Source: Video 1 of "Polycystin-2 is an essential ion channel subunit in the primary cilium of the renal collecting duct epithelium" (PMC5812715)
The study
The authors culture primary inner medullary collecting duct epithelial cells (pIMCD) from mouse kidneys and use patch-clamp electrodes to record electrical currents from the primary cilium or from the plasma membrane. They ask whether polycystin-1 and polycystin-2, whose genes are mutated in polycystic kidney disease, contribute to these currents.

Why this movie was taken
It documents the recording set-up on one live pIMCD cell carrying the cilia reporter Arl13b-EGFP, which makes the primary cilium fluoresce. The glass patch electrode comes in from the right. The operator moves the focal plane through about 9 µm in z and moves the electrode along the y-axis while refocusing. It is a single view in grey; the label at lower left gives the light in use: DIC (white light) or GFP (488 nm), alone or together, so brightness changes can come from switching the light. Inverted microscope, 60x objective. Scale bar 5 µm. No clock is printed and the frame interval is not given. Any doxycycline (gene deletion) treatment is not stated.

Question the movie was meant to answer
Which part of the cell is the electrode attached to?

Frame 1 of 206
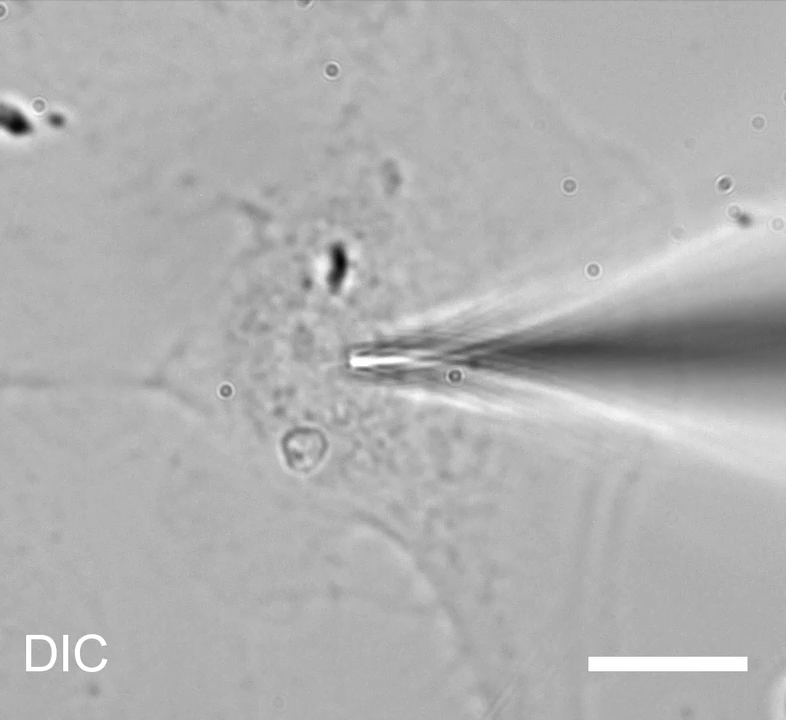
The pIMCD cell is a collecting-duct epithelial cell that normally raises one primary cilium from its apical surface into the tubule lumen. The cilium is a microtubule core, anchored by a basal body, inside a sleeve of membrane continuous with the plasma membrane but with its own set of proteins. Arl13b, a small GTPase concentrated in that sleeve, carries EGFP here, so 488 nm light should reveal the cilium. Polycystin-1 and polycystin-2 also localize to cilia in kidney epithelia, and the study asks whether they contribute to the ionic currents there or in the plasma membrane. Because the cilium has so little membrane compared with the cell body, a current can be assigned to it only if the electrode's attachment site is certain.

At this moment the cell lies spread and thin, its granular cytoplasm, probably rich in organelles and vesicles, thinning toward smooth margins. The electrode tip, a little under a micrometre across, sits over this granular region. Under DIC alone a faint streak, about 0.7 µm long, runs from the tip over the cell; it could be part of a cilium, but I cannot identify it, which is expected for a structure only about 0.2–0.3 µm wide. The tip could therefore be holding the cilium above the cell or touching the apical membrane; this overlap in projection does not decide it, and no electrical seal can be seen.

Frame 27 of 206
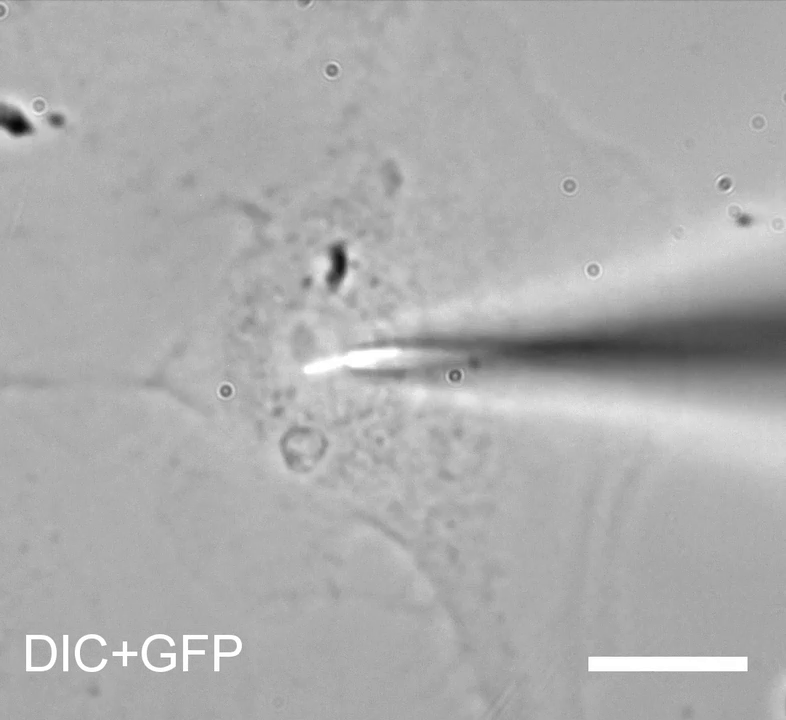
The cell does carry a primary cilium, and it lies in line with the electrode. Under 488 nm light, Arl13b-EGFP marks a rod of ciliary membrane reaching about 1.5 µm beyond the tip, over the granular cytoplasm. It appeared within a few frames as the light changed, so this is excitation of a cilium already present, not growth. The reporter stays concentrated in the rod, with no comparable glow from the cell body, consistent with a ciliary membrane kept distinct from the plasma membrane.

The upright cilium I allowed for earlier now looks unlikely: this one runs more nearly parallel to the cell surface. When focus briefly left the cytoplasm, the exposed part thinned and dimmed while the tip stayed defined, so the cilium probably tilts from its base on the cell toward the electrode. The rest may lie inside the tip, but bright glass hides that boundary. Contact with the cilium is now favoured; whether it is held will show when the electrode moves.

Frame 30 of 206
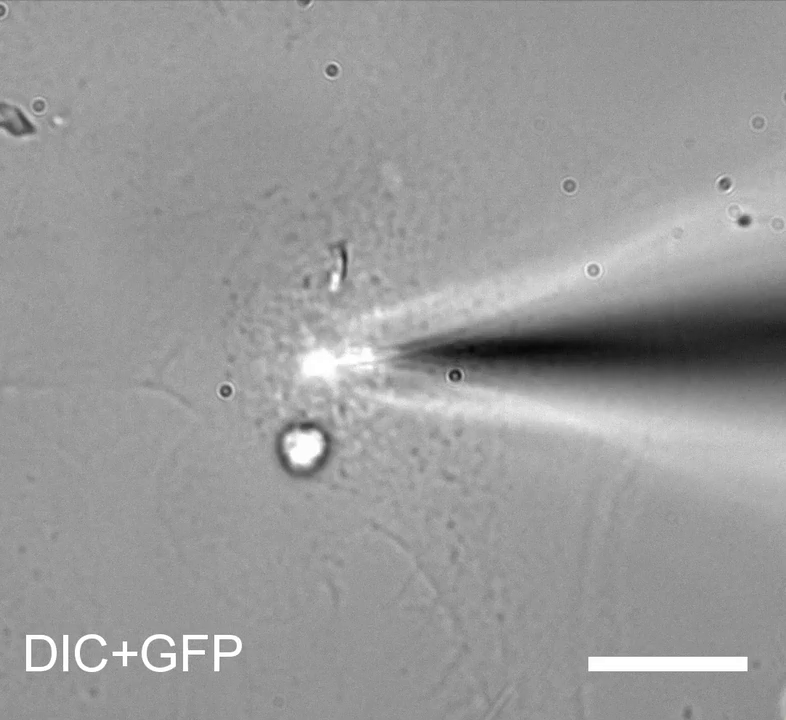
The cilium has not swollen or retracted; the operator has moved the focal plane away from it. Within three frames, the rod of Arl13b-EGFP has become a broad glow where its exposed end lay, with fainter streaks toward the electrode. The tip has lost its outline at the same time, while fine cytoplasmic granules sharpen beneath. The plane has therefore dropped toward the cytoplasm, leaving the exposed cilium and tip together above it, as expected for a cilium projecting from the apical surface.

The glow probably combines defocused reporter and light refracted by the glass, so it does not show Arl13b gathering at the ciliary base. The round body nearby brightens too, probably as a refractile object rather than a second reporter pool. The exposed end does not sharpen into an identifiable base, so my suggested tilt toward the electrode remains unconfirmed. The tip has not visibly shifted sideways, so attachment is still untested.

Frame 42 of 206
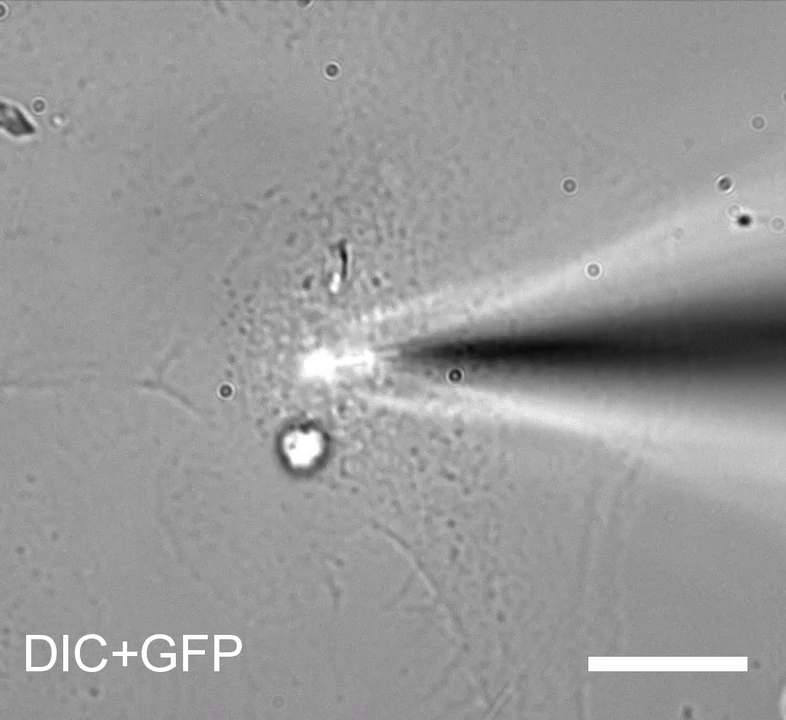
The cell keeps its cilium above its body while the operator takes the focus down and then back up. At the deepest point the granular cytoplasm and cell borders sharpen, and the granules turn from dark to bright, as small refractile bodies do when the plane passes through them. There the Arl13b-EGFP streak toward the electrode disappears into a broad glow along with the tip's outline; the streak returns, and the granules darken again, as focus rises.

The sharpened borders meet at a three-way junction, so this cell belongs to an epithelial sheet with neighbours pressed against it. The glow persists longest at the end of the cilium away from the electrode. That weakly supports this end being the lower one, nearer the base, although refraction by the glass could mimic it. The cilium shows no lasting bend or shift, and the electrode has not moved sideways, so attachment is still untested.

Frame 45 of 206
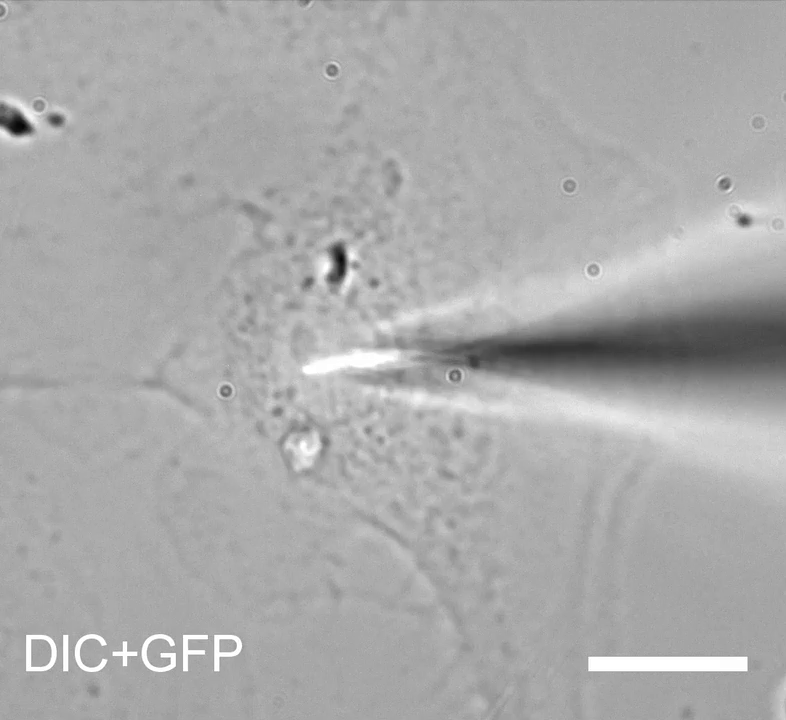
The cilium is one continuous, slightly curved rod of membrane lying close above the apical surface, and the rising focal plane has now reached it. Arl13b-EGFP sharpens along about 3 µm, twice the length I could see beyond the tip before. A cilium could not grow that much in three frames, so the added length was already there, out of focus or hidden by the glass. The broad glow has collapsed into the rod's narrow free-side end, confirming that it was defocused light rather than an Arl13b pool. The round body dims with refocusing, as a refractile object would.

Most of the rod is sharp at once, so its slope is shallow. The cytoplasmic granules have softened, placing them just below. Toward the electrode the signal frays into faint lines where the glass is still blurred, so the cilium probably continues up to or into the tip. With no sideways movement of the electrode yet, alignment still does not prove attachment.

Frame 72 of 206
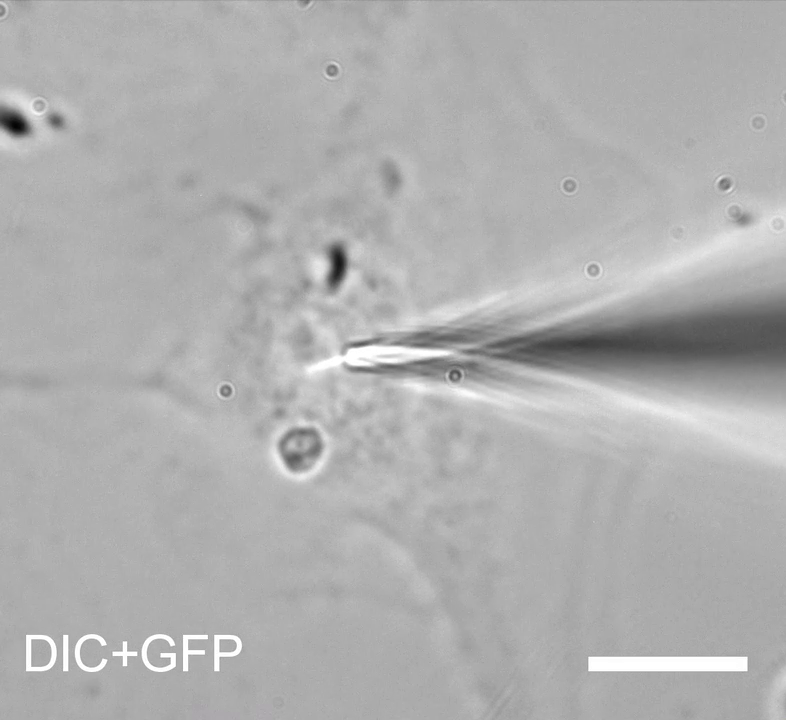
The cilium now behaves like a rod held at one end and anchored at the other. As focus rises to the electrode, the glass rim sharpens and only about 1.3 µm of Arl13b-EGFP-marked cilium remains exposed. Since about 3 µm was visible earlier, slightly more than the outer half probably lies inside the tip, although bright glass could hide a cilium pressed against its outside. The cytoplasmic granules blur, so the electrode is holding its place above the apical surface rather than pressing into it at this plane.

Later in the interval the electrode shifts sideways by about 0.3 µm and stays there. The exposed cilium steepens with it, from about 10° to 17° off the electrode's axis, while its far end keeps its position over the cell. This is the first mechanical evidence for attachment. It also supports the far end being the base, presumably fixed by the basal body. The displacement is small, so a larger movement is needed to rule out refraction and simple pushing.

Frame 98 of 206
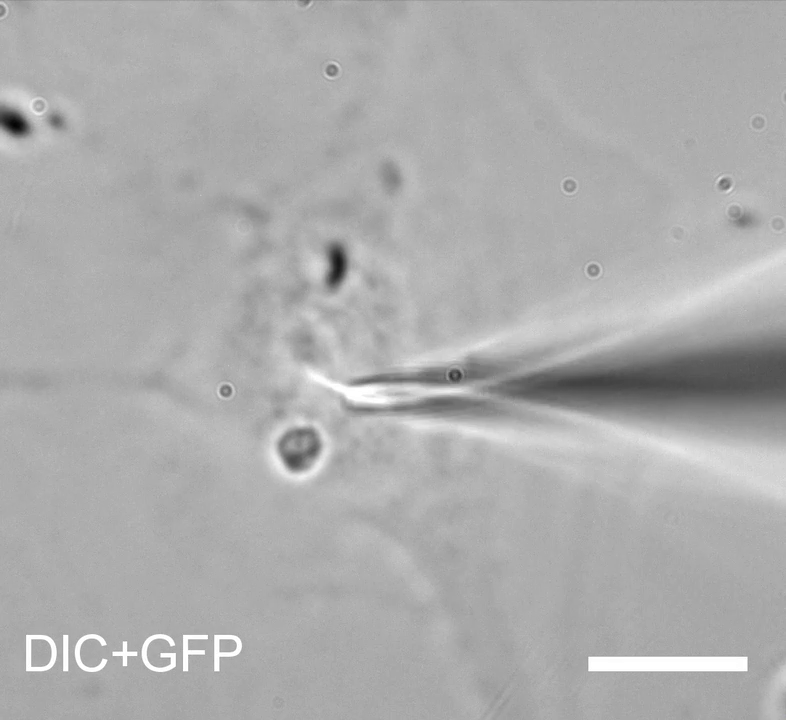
The cilium is captured at its outer part and anchored at its base. As the electrode sweeps sideways by about 1.4 µm, the Arl13b-EGFP-marked cilium swings with it, lining up with the electrode midway and then angling to the opposite side. Its far end stays in place over the cell throughout, so the rod pivots there, presumably where the basal body fixes the axoneme.

When the electrode then backs up by about 0.2 µm, the cilium's angle eases with it, from about 31° to 26°. Following in both directions, with the junction always at the tip's mouth, makes refraction or simple pushing unlikely. The cytoplasmic granules and cell borders are not dragged along, which argues against a grip on the apical membrane.

The cilium bends at the glass rim without breaking, as a flexible axoneme allows. The exposed length is shortest, about 1.25 µm, when cilium and electrode are in line and reaches about 1.5 µm near the widest angle. The rim keeps its distance along the electrode's axis, so sideways pull probably draws a little more cilium out of the mouth, although tilt and focus could contribute. An electrical seal still cannot be judged from images.

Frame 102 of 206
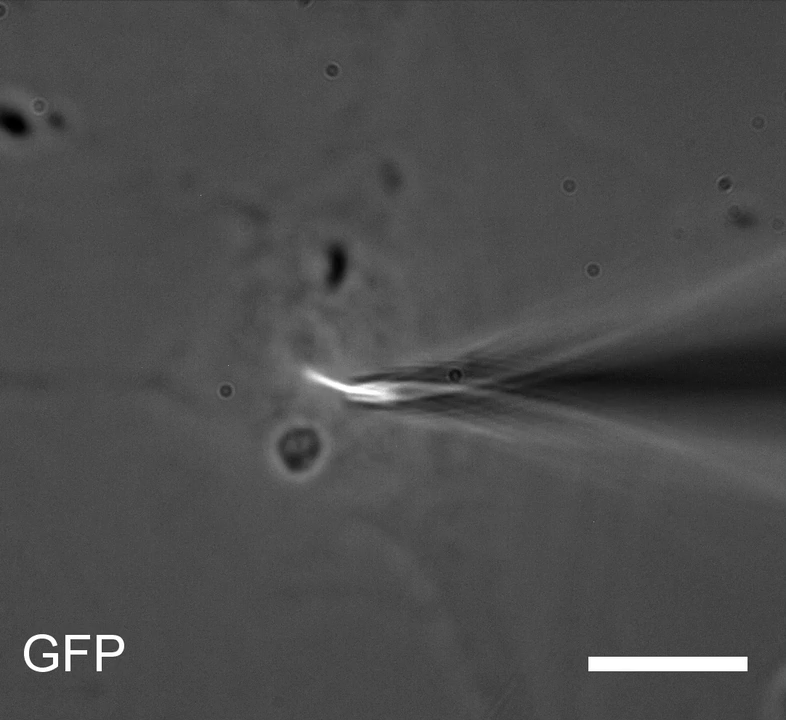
The cilium continues past the electrode's mouth as one unbroken membrane rod, with its outer part now traceable within the outline of the tip. As the white light fades, the bright glass that hid this part dims while Arl13b-EGFP stays strong, from the anchored end over the cell to about 1.5 µm beyond the rim. Adding the exposed 1.3–1.4 µm gives about 3 µm, matching the length seen earlier at the lower focus. Roughly half of the cilium therefore seems to be inside in this position, although refraction blurs its far end, and some white light still outlines the glass.

The rod curves smoothly at the rim rather than kinking, so the axoneme probably bends elastically under the sideways load. The electrode and cilium base hold still, and the cell body shows no comparable glow. The reporter thus remains ciliary, and no labelled membrane is visibly torn off or spilled. The contrast gain comes from the light change, not from reporter entering the cilium.

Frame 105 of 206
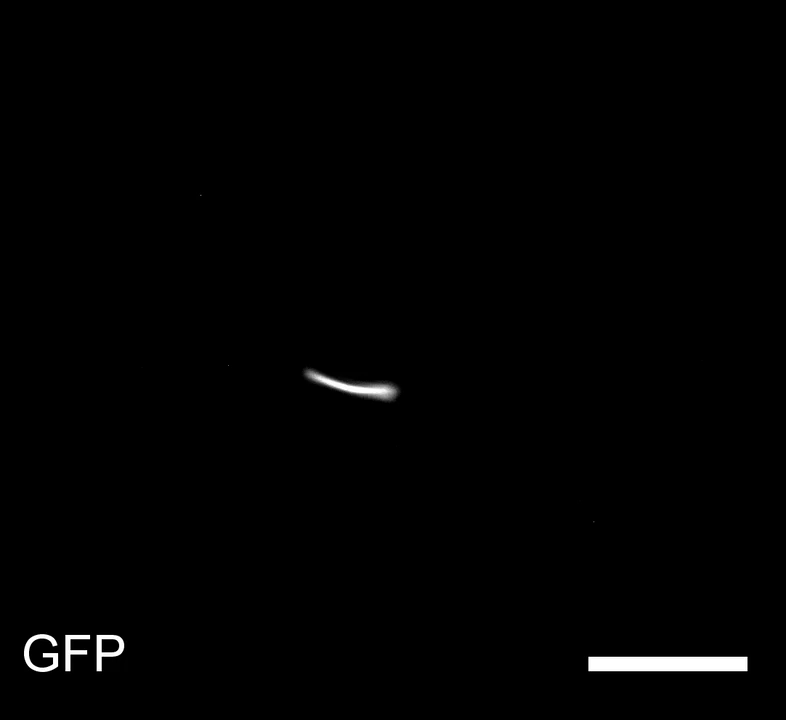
The cilium now shows its whole labelled length, from its anchored end to a rounded end inside the electrode. With the white light gone, Arl13b-EGFP alone marks one curved, unbroken rod about 3 µm long. The rim last lay about halfway along it and the rod has not moved, so about 1.5 µm is probably inside the glass. The paler lines deeper in the electrode vanish with the white light, so they were glass optics rather than ciliary membrane.

The captured end is broader, about 0.4–0.5 µm across. Suction may have loosened membrane from the axoneme there, but defocus or refraction by the glass could widen it equally well. The base-side part stays narrow and the bend persists, as expected for an axoneme still held under sideways load. The cell body shows no detectable reporter, although this dark display could hide a weak plasma-membrane pool.

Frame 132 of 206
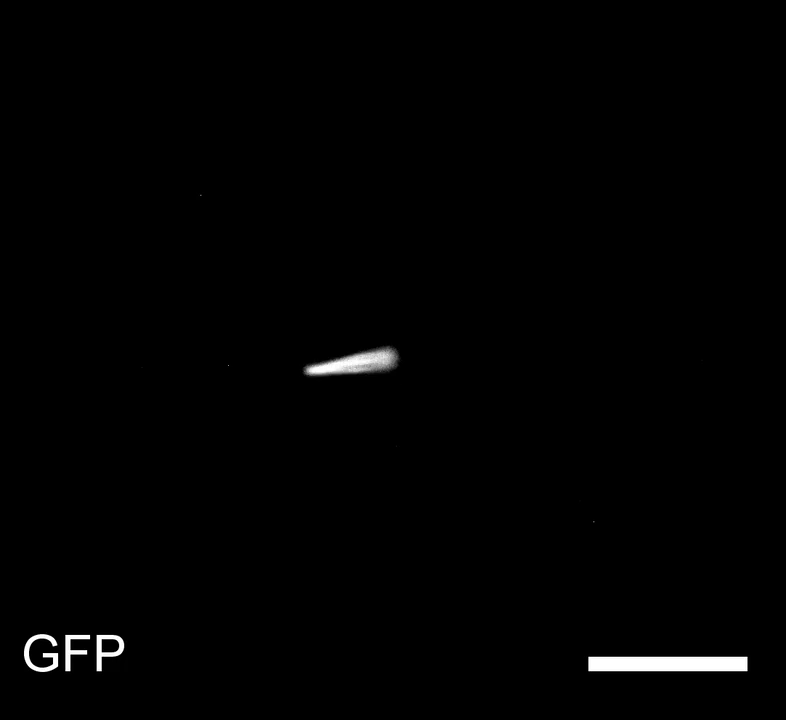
The cilium swings as a flexible rod held at both ends, pivoting at its base while its captured end is carried sideways. The electrode is dark under 488 nm light alone, but these swings are presumably its y-movements, since primary cilia normally lack the motors for beating. The outer end drifts until the rod is almost straight, returns past its starting position, then crosses to the other side within five frames, a sweep of about 1.5 µm. The base hardly moves. At the widest deflection the outer end also draws back about 0.25 µm toward the cell, then extends again as the rod straightens, so the captured part probably slides a little inside the mouth rather than being rigidly clamped.

The wedge of Arl13b-EGFP now seen is not swelling: a similar fan collapsed to a thin rod within three frames earlier. The base-side end brightens in both fans, so focus has probably dropped toward the base and left the outer end blurred; smearing during the swing may add to it. At the widest deflection the cilium bent most sharply near mid-length, supporting the rim position and roughly half captured. It straightened and rebent without breaking, consistent with an elastic axoneme. The captured end stayed about 0.35–0.4 µm wide while the base-side part was thin, so motion alone does not explain its breadth.

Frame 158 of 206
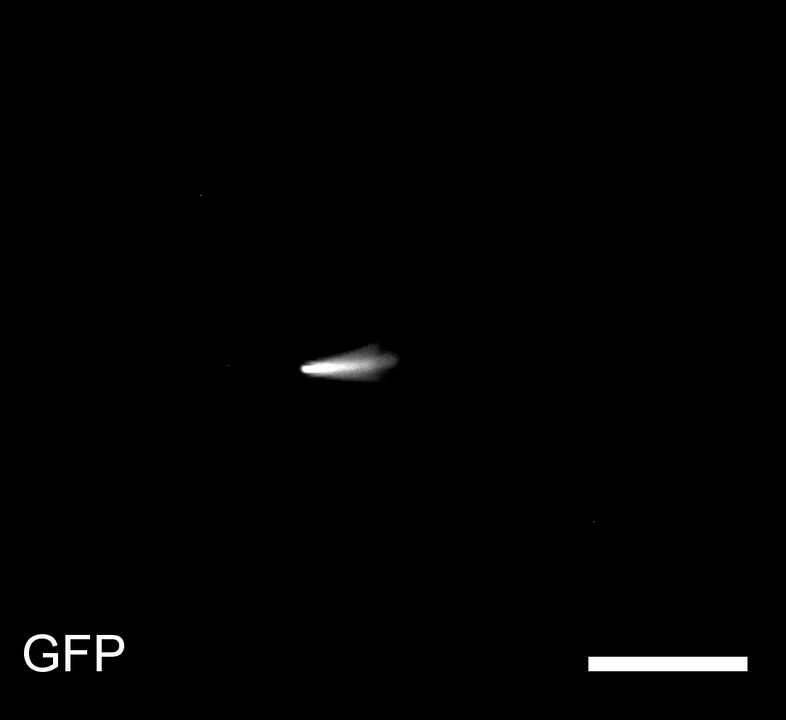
The cilium tip is deflected and then brought back more slowly while its base stays put, as an elastic rod held at its outer end should behave. The captured end swings sideways by about 1 µm within seven frames, changes little in the next image, and eases nearly to line over roughly fifteen frames more. At full deflection, the exposed part angles steeply, about 40° off the electrode's axis, but the outer segment still points close to that axis, as expected if the glass walls constrain it.

The smooth bend now lies nearly 2 µm from the base and 1.2 µm from the end, and the outer end has drawn back about 0.2 µm toward the cell. That fits a rim fixed along the electrode's axis: the steeper the cilium runs, the more of it must lie outside, so some captured length has probably slid out. Sliding without release means the glass holds the cilium but does not clamp it rigidly.

Arl13b-EGFP is brightest and sharpest in the outer segment at full deflection, but on return the base sharpens while the outer part dims and frays. Focus has probably dropped toward the base, supporting a cilium that rises toward the electrode.

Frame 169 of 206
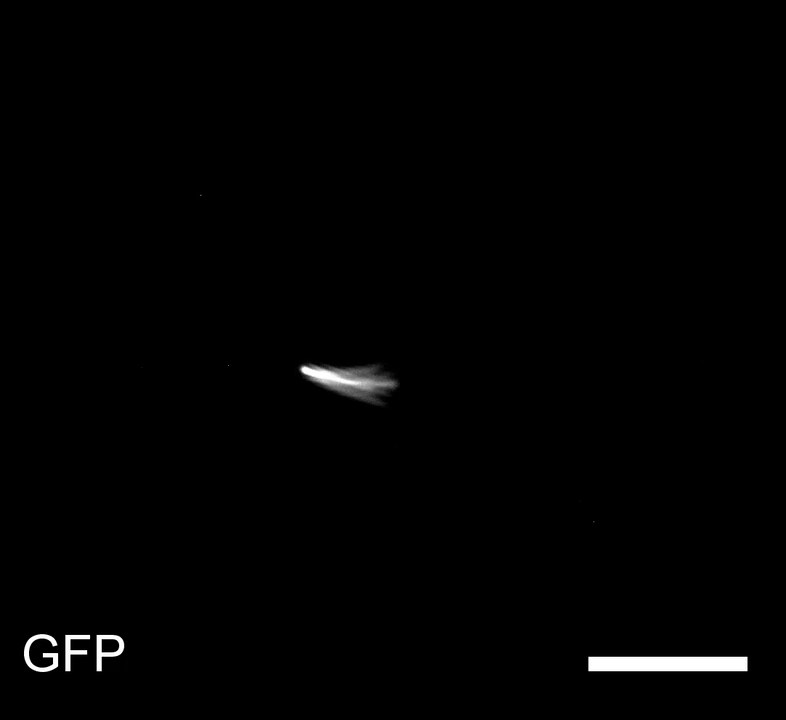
The captured cilium is carried sideways again and then held, pivoting on a base that stays fixed over the cell. Its outer end passes through line with the base and stops about 0.45 µm beyond it, a sweep of about 0.7 µm within seven frames. The next new image shows the same pose, so the glass and the basal anchor both appear to be holding, although each image is repeated over several frames and the hold is sampled only twice. The length stays near 3 µm, giving no sign of retraction or pull-out.

The base-side part now angles while the outer part points along the electrode's axis, with a smooth bend roughly halfway along. If that marks the rim, about half of the cilium is inside, although defocus makes this uncertain.

The fan of Arl13b-EGFP persists while the cilium is still, so motion blur cannot explain this one. Defocus spreads light from one rod, rather than ciliary membrane splitting: in another movie of this study, a cilium free of any electrode fans into similar streaks as focus moves toward its base. Refraction by the glass may add to it here. The sharp base again supports a cilium rising toward the electrode.

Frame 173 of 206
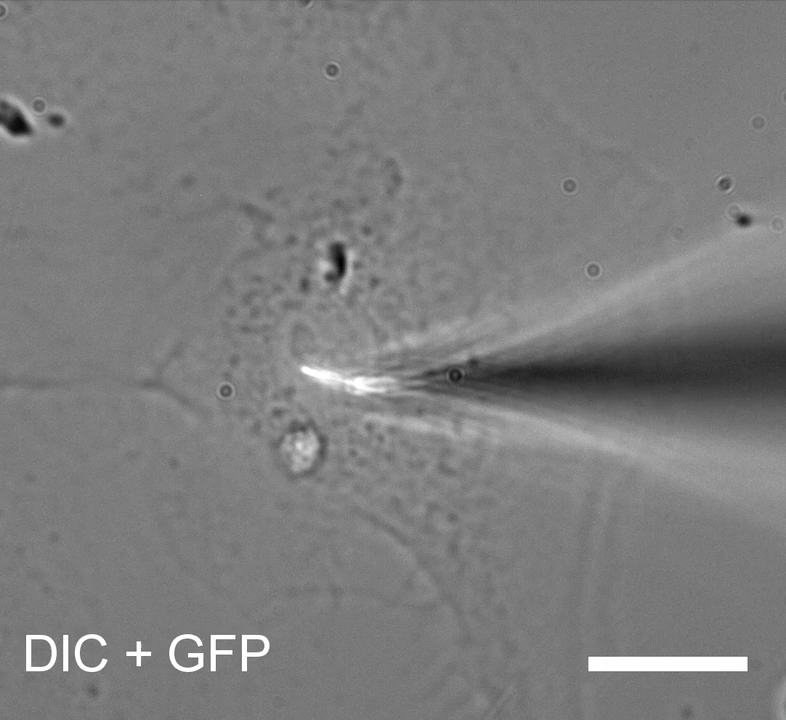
The cilium has come through the sideways pulls still anchored to its cell and lined up with the electrode. White light is back, and the base and bend of the Arl13b-EGFP rod have not moved, so the grip still holds in this pose. The outer segment runs straight into the electrode's axis, supporting my assumption that the electrode drove the swings seen in the dark.

Cytoplasmic granules and the three-way cell junction are fairly sharp while the electrode's mouth is blurred, so the focal plane lies near the apical surface. The sharp base at this same plane strengthens the case that the cilium rises from the cell toward a tip held above it. The reporter frays where the glass itself breaks into streaks, which fits defocus and refraction rather than splitting membrane.

The cell shows no obvious blebbing or torn border. With the rim out of focus, the captured fraction, perhaps half, cannot be checked here.

